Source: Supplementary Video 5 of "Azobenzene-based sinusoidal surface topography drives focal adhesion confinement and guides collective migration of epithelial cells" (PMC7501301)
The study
The authors grow sheets of MDCK II dog kidney epithelial cells on collagen I-coated films of an azobenzene glass, either flat or patterned by light with smooth sinusoidal ridges (1 µm period, roughly 150–250 nm deep), and test how surface shape affects collective cell migration.

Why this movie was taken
It is a wound healing experiment in which cell–cell junctions are disturbed. A PDMS slice is removed to expose free surface next to the cell sheet. Phase contrast time-lapse, no fluorescent marker. Six panels: left column flat, right column orthogonal pattern (ridges perpendicular to the wound edge). Top row: wild-type cells with anti-histone H3 (control antibody). Middle: wild-type cells with DECMA1, an antibody that blocks E-cadherin (adherens junctions). Bottom: ZO-1/ZO-2 double knockout cells (tight junction adaptor proteins missing) with DECMA1. The cell sheet starts at the left of each panel, with bare surface to its right. Imaging lasted about 48 h; the clock appears to be in h:min. Scale not given.

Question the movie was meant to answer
How does the wound edge behave over time on each surface, and does this depend on cell–cell junctions?

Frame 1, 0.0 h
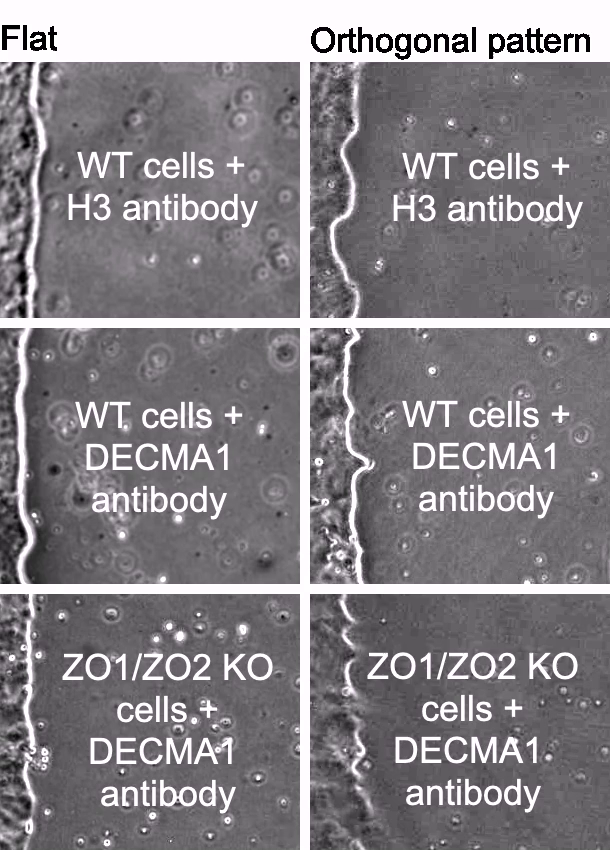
MDCK II cells form a kidney-type epithelial sheet, gripping collagen I through integrins and each other through E-cadherin adherens junctions and tight junctions, which ZO-1 and ZO-2 link to actin. When a barrier is lifted, cells at a free margin normally extend lamellipodia, pull on the substrate and, through their junctions, tug on the cells behind, so the sheet advances together. In other epithelia, actin cables spanning neighbouring edge cells hold the front even, while leader cells draw out fingers. The experiment asks whether shallow ridges running in the direction of advance change that behaviour, and whether the change needs junctions: DECMA1 blocks E-cadherin adhesion, and the double knockout also removes the ZO scaffold.

For now all six sheets sit at the start line, with no cells yet spread across the bare surface. The margin cells are still steep and thick, giving the bright phase halo along the edge, and no broad, flat lamellipodia are visible. DECMA1-treated wild-type sheets remain continuous, so blocking E-cadherin has not visibly scattered them. The edges are fairly smooth on flat film but more undulating on ridges, and scalloped in the knockout. Since migration has barely begun, this unevenness probably reflects how the sheets grew against the PDMS or tore on its removal.

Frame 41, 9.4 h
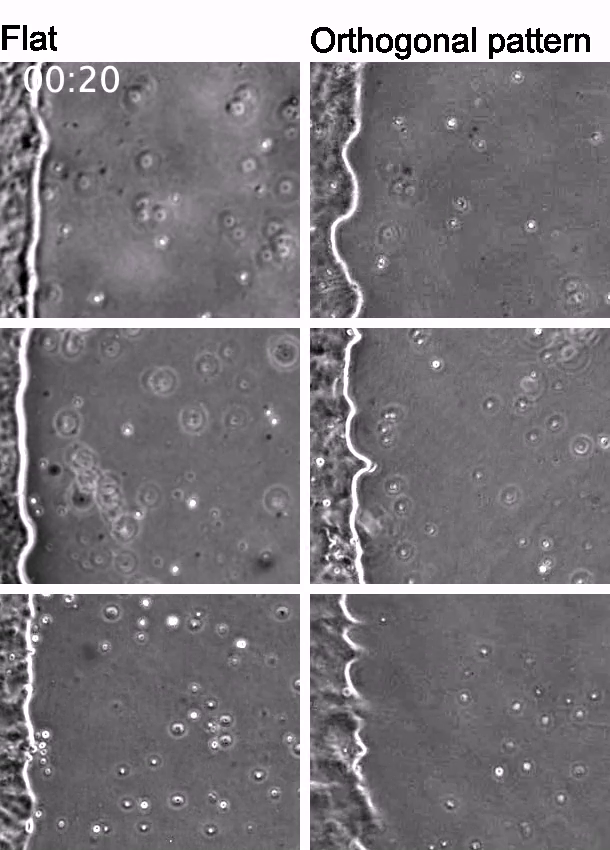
The sheets have barely begun to respond: the movie's own clock reads only 20 minutes, and all six margins lie essentially where they started. The thick bright halo persists along most of the edge, so most margin cells are still steep rather than flattened onto the collagen. This tells us that the undulations on the ridges and the scallops in the knockout were there from the outset and are not yet a migration response. In the knockout sheet on ridges, the halo is broken and fades at several points between the scallops, so the margin there is probably thinner and some cells may already have been spreading at the start, which qualifies my earlier statement that none were.

In other epithelia, edge cells need time after release to activate Rac, build branched actin and form new integrin adhesions, so this lag is expected. Rounded bodies over the bare surface shift or vanish; they are probably loose cells or debris, not migrants from the sheets.

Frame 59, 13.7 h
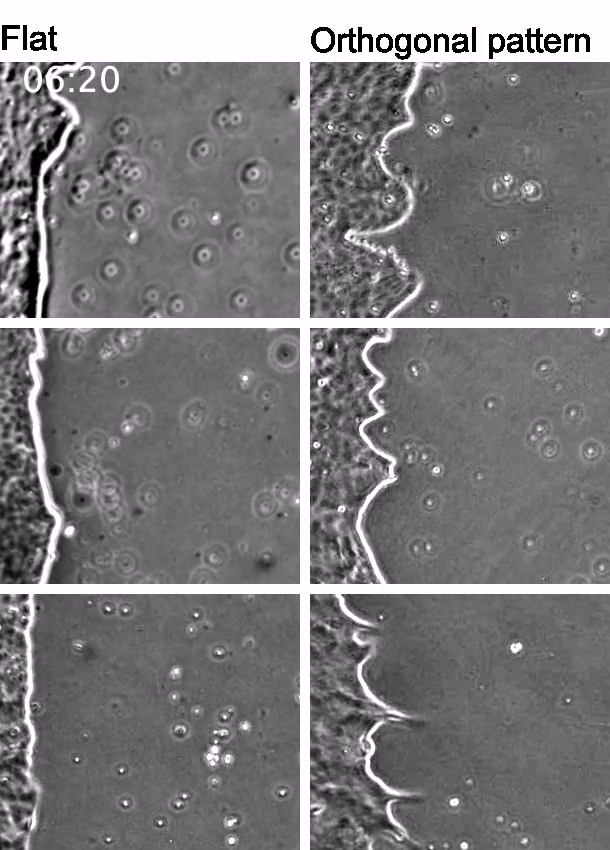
The sheets have left their lag phase, and over six hours wild-type cells on ridges advance furthest, as blunt multicellular lobes separated by a deep notch that barely moves. The notch lies at a dip already present at the start, so migration is amplifying an existing unevenness. Probably the ridges stabilise adhesions and protrusions along the direction of advance, while lateral coupling is too weak to pull the lagging cells level. The flat control moves little except for one bulge.

With DECMA1, wild-type cells still move as continuous sheets, shallowly bent on flat film and wavier on ridges, so any loss of E-cadherin adhesion has not stopped collective advance. Knockout cells on flat film hardly move. On ridges they draw out thin, pointed protrusions along the ridge direction, with smooth concave margins between them. This supports the earlier suggestion of spreading where the halo was broken. The arcs suggest contractile actin cables strung between anchored tips, though actin is not labelled here.

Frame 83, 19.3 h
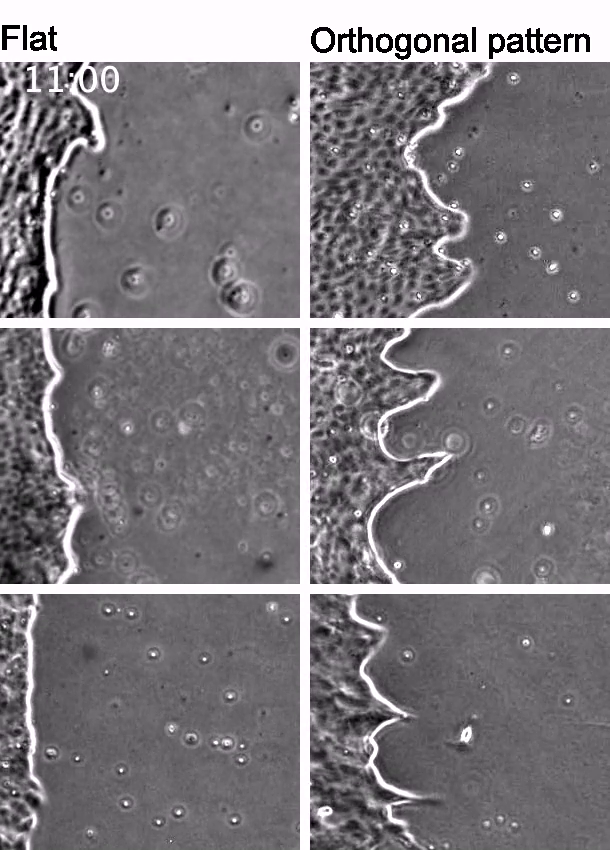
The junction-impaired sheet now loses a cell. In the knockout on ridges, the cell at the tip of one protrusion stretches ahead along the ridge direction, its link to the sheet breaks by about 10 h on the clock (circled by the authors), and by 11 h it sits alone while the margin behind has pulled back to a short point. Probably its traction, opposed by contraction in the sheet, exceeded what the remaining junctions could bear. DECMA1-treated wild-type fingers lengthen and sharpen but stay attached, so the ZO scaffold probably adds strength; without untreated knockout cells, its share cannot be separated from that of E-cadherin.

Control wild-type cells on ridges fill their deep notch from its apex, faster than the lobes advance. This corrects my earlier view that lateral coupling was too weak: with E-cadherin unblocked, neighbours can rejoin and pull laggards forward. On flat film, wild-type sheets creep ahead and knockout cells barely move.

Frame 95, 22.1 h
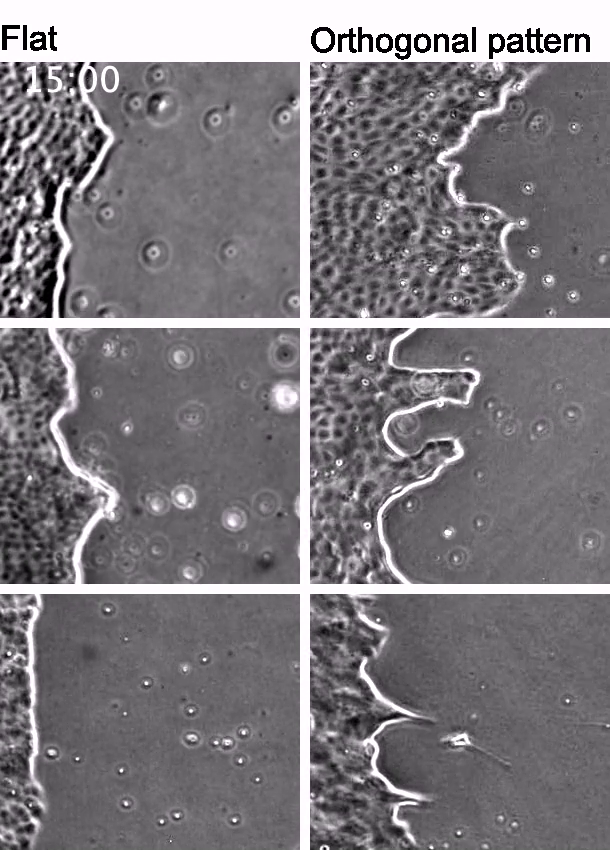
With E-cadherin unblocked, wild-type cells on ridges advance as a connected front, and their catch-up in the deep notch is now complete: cells fill its last small cleft between the two leading tips, leaving one broad lobe. A second, neighbouring bay in the margin, shallower at first, moves forward too but more slowly than the lobes, so it is now the deepest notch. Neighbours have therefore levelled one gap while another lags.

With DECMA1, the ridge fingers become blunt, several-cell-wide columns. The upper one lengthens clearly, the lower mainly widens, and the bays between them hardly move. Followers still enter the fingers, so front-to-back cohesion persists, while sideways recruitment of bay cells is probably weak. The flat DECMA1 sheet also forms a wide, pointed bulge, so outgrowth does not require ridges, though its margin lacks deep bays.

The freed knockout cell extends long, thin processes, the forward one oblique to the advance, but its body makes no net progress. Losing neighbours has therefore not produced fast single-cell migration. One sheet tip behind it extends, while flat knockout cells barely move.

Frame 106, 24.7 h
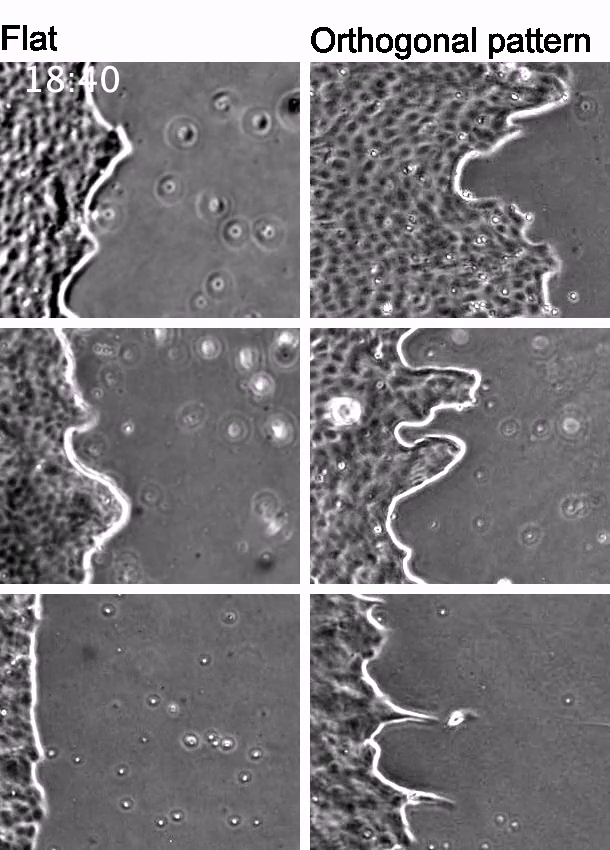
DECMA1-treated wild-type cells on ridges now close the bay between the two fingers instead of extending them: both tips stall, while bay cells move forward and the upper finger's flank spreads into the gap. This corrects my view that sideways recruitment was weak. Residual E-cadherin or other adhesions probably still couple these cells, though simple spreading into free space could also narrow the bay. On flat film, the DECMA1 bulge rounds off and the margin advances on both sides of it.

Control cells on ridges keep advancing, the lobes faster than the notch. The flat control also moves, with cells below its main tip forming a second bulge.

The freed knockout cell retracts its long processes by about 16:20, becomes compact, then moves sideways across the ridges and re-elongates just ahead of the upper sheet tip, without clear contact. The ridges therefore do not confine this cell to their direction. The lower tip lengthens while its neighbouring bays stay put, and the flat knockout edge barely moves.

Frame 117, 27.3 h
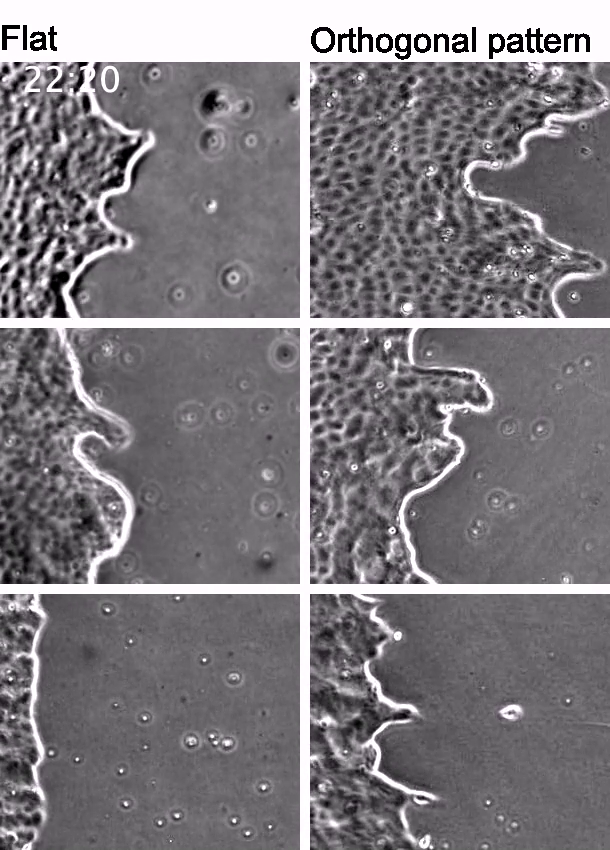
Knockout cells on ridges now separate further into two behaviours. The freed cell moves ahead along the ridge direction, mostly between 19:20 and 21:00, while compact and rounded, and covers about as much ground as the control lobes. This corrects my suggestion that losing neighbours had not enabled effective single-cell migration. Its bright, rounded shape suggests weak adhesion, so some passive drift cannot be excluded. Behind it, both sheet tips shorten and blunt while the bays hold still, probably because contraction exceeds what the tip adhesions can resist.

DECMA1-treated cells on ridges finish filling the bay, merging the two fingers into one broad, stepped outgrowth. On flat film, they push out a hooked finger above the nearly stalled bulge, leaving a deep bay that my earlier note said was absent.

Control lobes on ridges advance, the lower sharpening to a point, while the notch lags. Flat controls also sharpen two tips, so ridges probably enhance fingering rather than create it. Flat knockout cells barely move.

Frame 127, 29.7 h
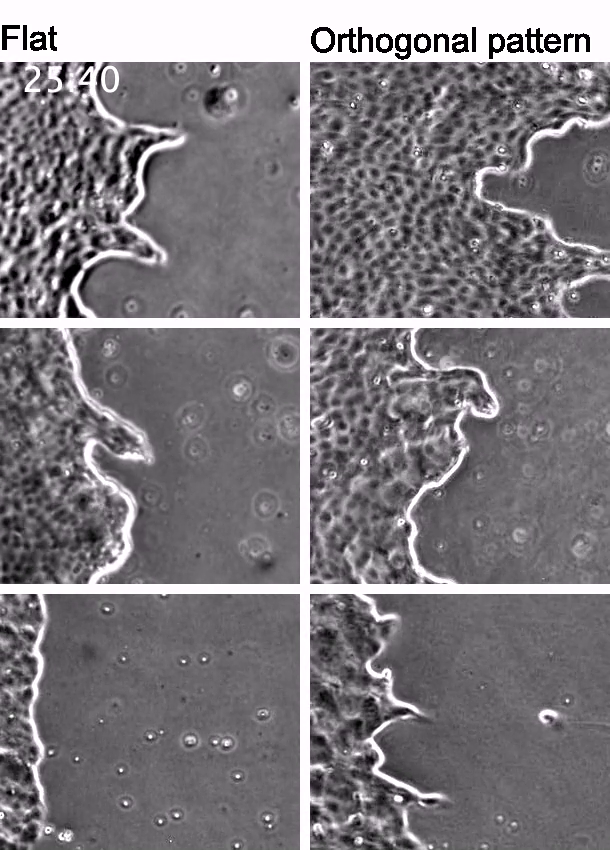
Flat control cells now move strongly, and they do so as a joined front: both pointed tips advance together, and the bay between them moves forward too, changing from a rounded arc to a sharp cleft after about 24:00. Cells behind the lower tip follow it as a narrowing, multicellular finger. Intact junctions probably pass the pull of edge cells to followers and bay cells. Ridges are therefore not needed for fingering, although on ridges the control lobes have run beyond the field while their notch still creeps.

With DECMA1, only the flat finger clearly extends, mainly at its tip, while the bulge below it stays stalled. On ridges, the merged outgrowth has nearly stopped.

The freed knockout cell keeps moving along the ridge direction, rounded until about 24:00 and then elongated and curved. This renewed shape change favours active crawling, though drift remains possible. Both sheet tips behind it lengthen slightly while the bays hold, so their earlier shortening was a temporary retraction. The flat knockout edge remains almost still.

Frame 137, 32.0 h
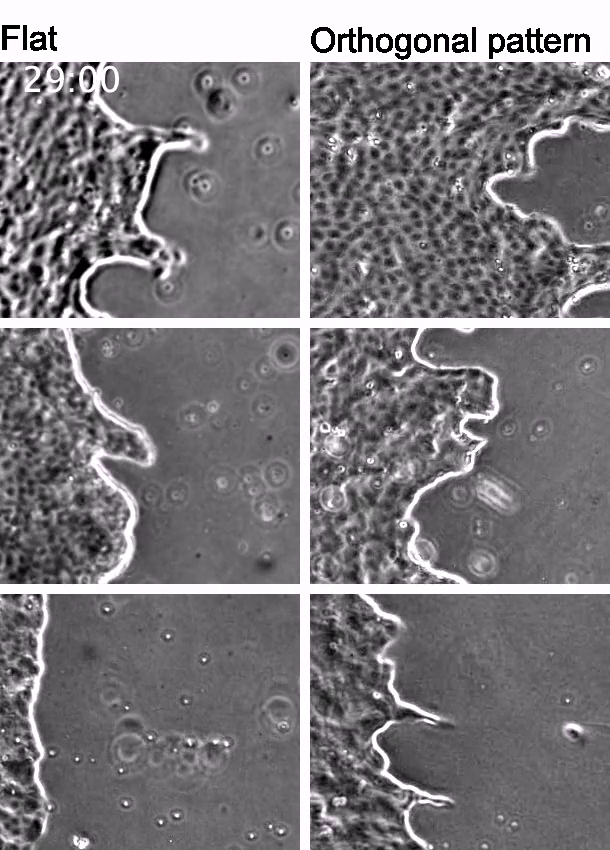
Flat control cells keep advancing as a joined front: both finger tips and the bay between them move forward at similar rates, and the bay edge pulls out into a nearly straight margin. This fits intact junctions, probably with edge-cell contractility, levelling the front locally. The lower finger's tip widens and sprouts a sideways protrusion after about 28:00, perhaps because its leading cells now explore more than one direction. Control cells on ridges still creep forward at the notch.

With DECMA1, the flat finger now stalls and thickens while cells narrow the bay beneath it into a cleft, so growth shifts from tip to flank, as it did earlier on ridges. There, the upper outgrowth broadens without lengthening, while a small tip pushes out below it across a new cleft, so their merger did not yield a stable common front.

Both knockout tips on ridges lengthen, the upper more, while their shared bay holds. The freed cell continues mainly along the ridges, becoming compact again, so shape alone cannot settle crawling versus drift. The flat knockout edge remains still.

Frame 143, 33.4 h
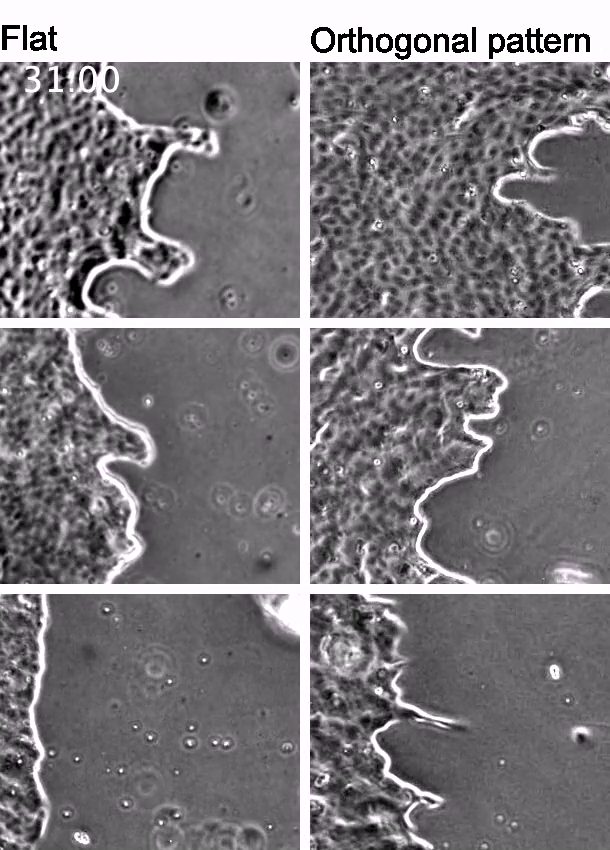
Knockout tips on ridges now behave independently: cells in the upper one stretch it further into a thin, tapered point along the ridges, while the lower one, extending until now, shortens and bends, and their shared bay holds. Another small point appears on the margin above them by about 30:40. Each tip is probably a local tug-of-war between its own adhesions and contraction in the sheet, with little pull passed to neighbours. The freed cell, compact, gains only a little ground ahead of them. The flat knockout edge stays still.

Control cells remain cohesive but do not keep a level front. On flat film, the upper tip advances and squares off and the lower fills out into a rounded lobe. The middle of the bay stays put while its upper side follows the upper tip, so the straight edge turns into an arc and the levelling I described was temporary. On ridges, cells in the notch push out a narrow projection as its apex creeps forward.

DECMA1-treated cells on ridges advance slightly at both tips and in the lower bay, so their outgrowth has not stopped. On flat film, the finger remains stalled while the cleft beneath it becomes shallower.

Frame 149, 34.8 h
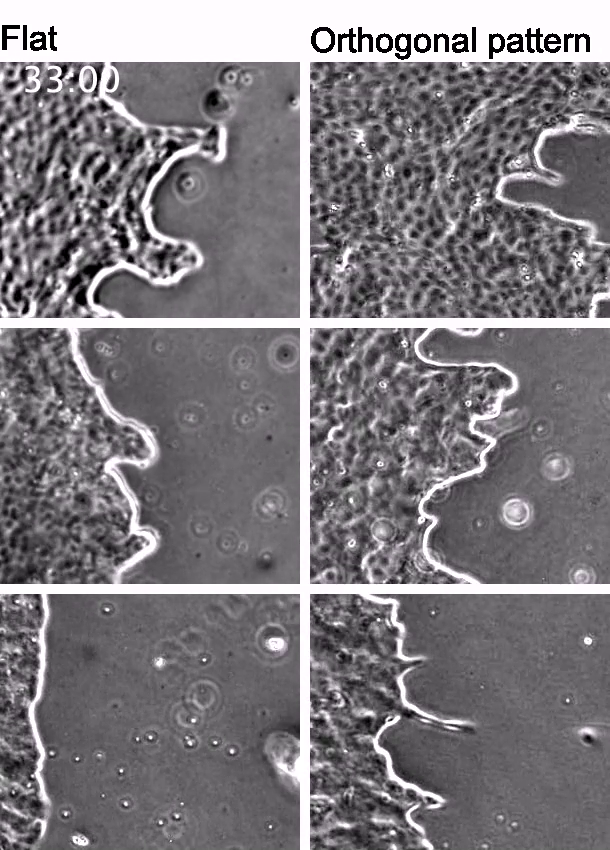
Knockout cells on ridges build another slender outgrowth: the small point that appeared above the upper tip lengthens steadily into a short spike along the ridges, while the margins on either side hardly follow. The long upper tip lengthens only slightly, the lower tip and shared bay hold, and the freed cell, still compact, creeps forward. A spike growing next to a static bay fits the idea of local pulling that is passed weakly to neighbours, though a contractile margin could hold the bay back as well. The flat knockout edge barely moves.

Control sheets keep moving as joined fronts. On flat film, both tips and the bay edges edge forward together; on ridges, the notch projection lengthens while its apex lags.

With DECMA1, ridge cells advance at the upper tip and slightly in the lower bay. On flat film, cells of the long-stalled bulge push out a pointed lobe as the cleft above keeps filling, so that stall was a pause, not lost motility.

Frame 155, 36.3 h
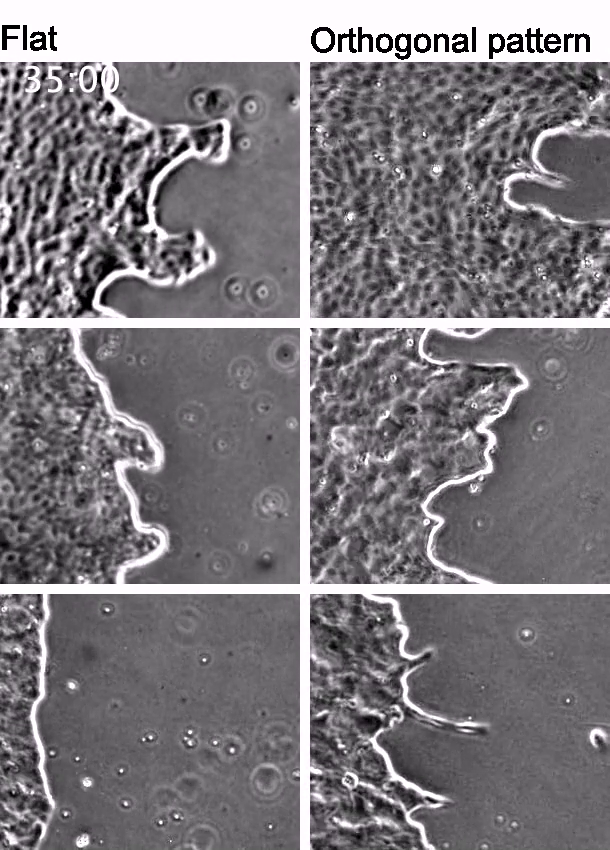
DECMA1-treated wild-type cells on ridges again turn from tip growth to filling in. Cells in the cleft beneath the upper outgrowth advance until it almost disappears, while the small tip below stays put and the upper tip sharpens and gains a little ground. The stepped margin becomes one oblique front, so these cells still close gaps locally, perhaps through residual adhesion or simply by spreading into free space. On flat film, both DECMA1 lobes and the cleft between them creep forward together.

Control cells stay joined: on flat film the lower lobe extends most, and on ridges cells of the lower lobe spread across the notch, narrowing it as its apex creeps forward.

Knockout cells on ridges lengthen all three slender tips, the long upper one most, while their bays hold. Cells behind the lower tip look more aligned toward it, so some pull may reach followers despite the impaired junctions. The freed cell inches ahead and changes from compact to curved, again favouring active crawling. The flat knockout edge barely moves.

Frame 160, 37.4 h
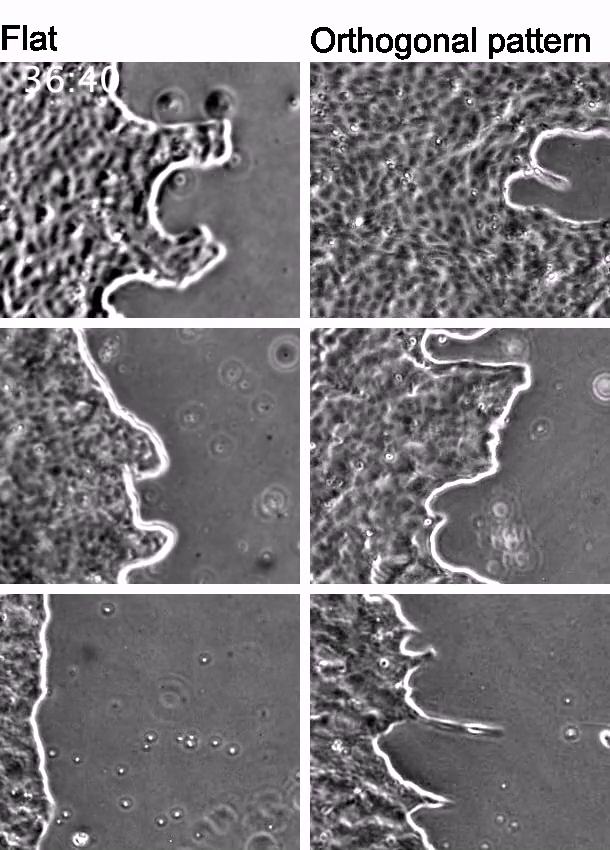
DECMA1-treated wild-type cells on ridges keep levelling their front locally. Cells just below the upper tip fill what remained of the cleft, and the tip, sharpened an hour or two ago, becomes blunt while gaining almost no ground. The small tip lower down and the bays beside it hold, so filling in reaches only near neighbours. On flat film, both DECMA1 lobes and the cleft between them again creep forward.

On flat film, control cells of the lower lobe draw its ragged front into an angled point that advances, while the squared upper tip and the bay edge stay nearly still, so the two fingers no longer move in step. On ridges, control cells thicken the notch projection, but its apex has paused.

Knockout cells on ridges extend the long upper tip furthest, with no shift in its bay. Cells above the youngest spike now push out a second point, leaving a small cleft, perhaps another local pull rather than shared advance. The freed cell reaches the edge of view; the flat knockout margin stays still.

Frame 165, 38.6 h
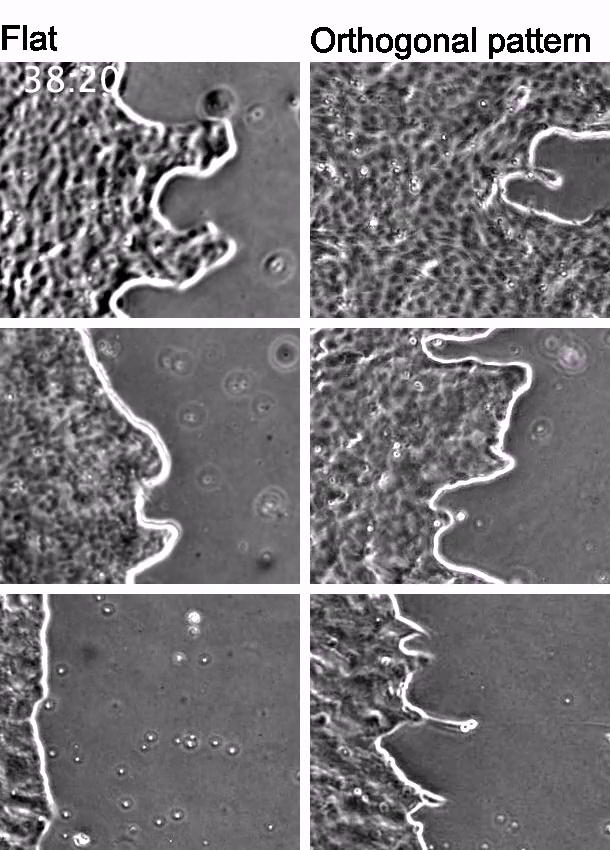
Knockout cells on ridges now show a probable division at the end of their longest outgrowth. The tip cell, extending for hours, pulls in sharply by 37:00, becomes one bright sphere by 37:20, and from 38:00 is replaced by two smaller round bodies side by side. This sequence almost certainly is mitosis. Cells entering mitosis dismantle their integrin adhesions in order to round up (PMC9106588), which would shorten the tip by itself, so the recoil need not mean that its adhesions tore under contractile load. Neighbours hardly react: the shared bay and lower tip hold, while the paired points above sharpen. The flat knockout edge is still.

DECMA1-treated cells on ridges push out a new point from the lower corner of their recently levelled front, steadily from about 37:00, so that levelling was again temporary. On flat film, they creep and the cleft becomes slightly shallower.

Flat control cells resume joined advance at both tips, and cells along the upper finger's flank narrow the bay. On ridges, the notch projection rounds up and shortens slightly while the apex slips back a little, perhaps under tension from elongated, bright cells behind it.

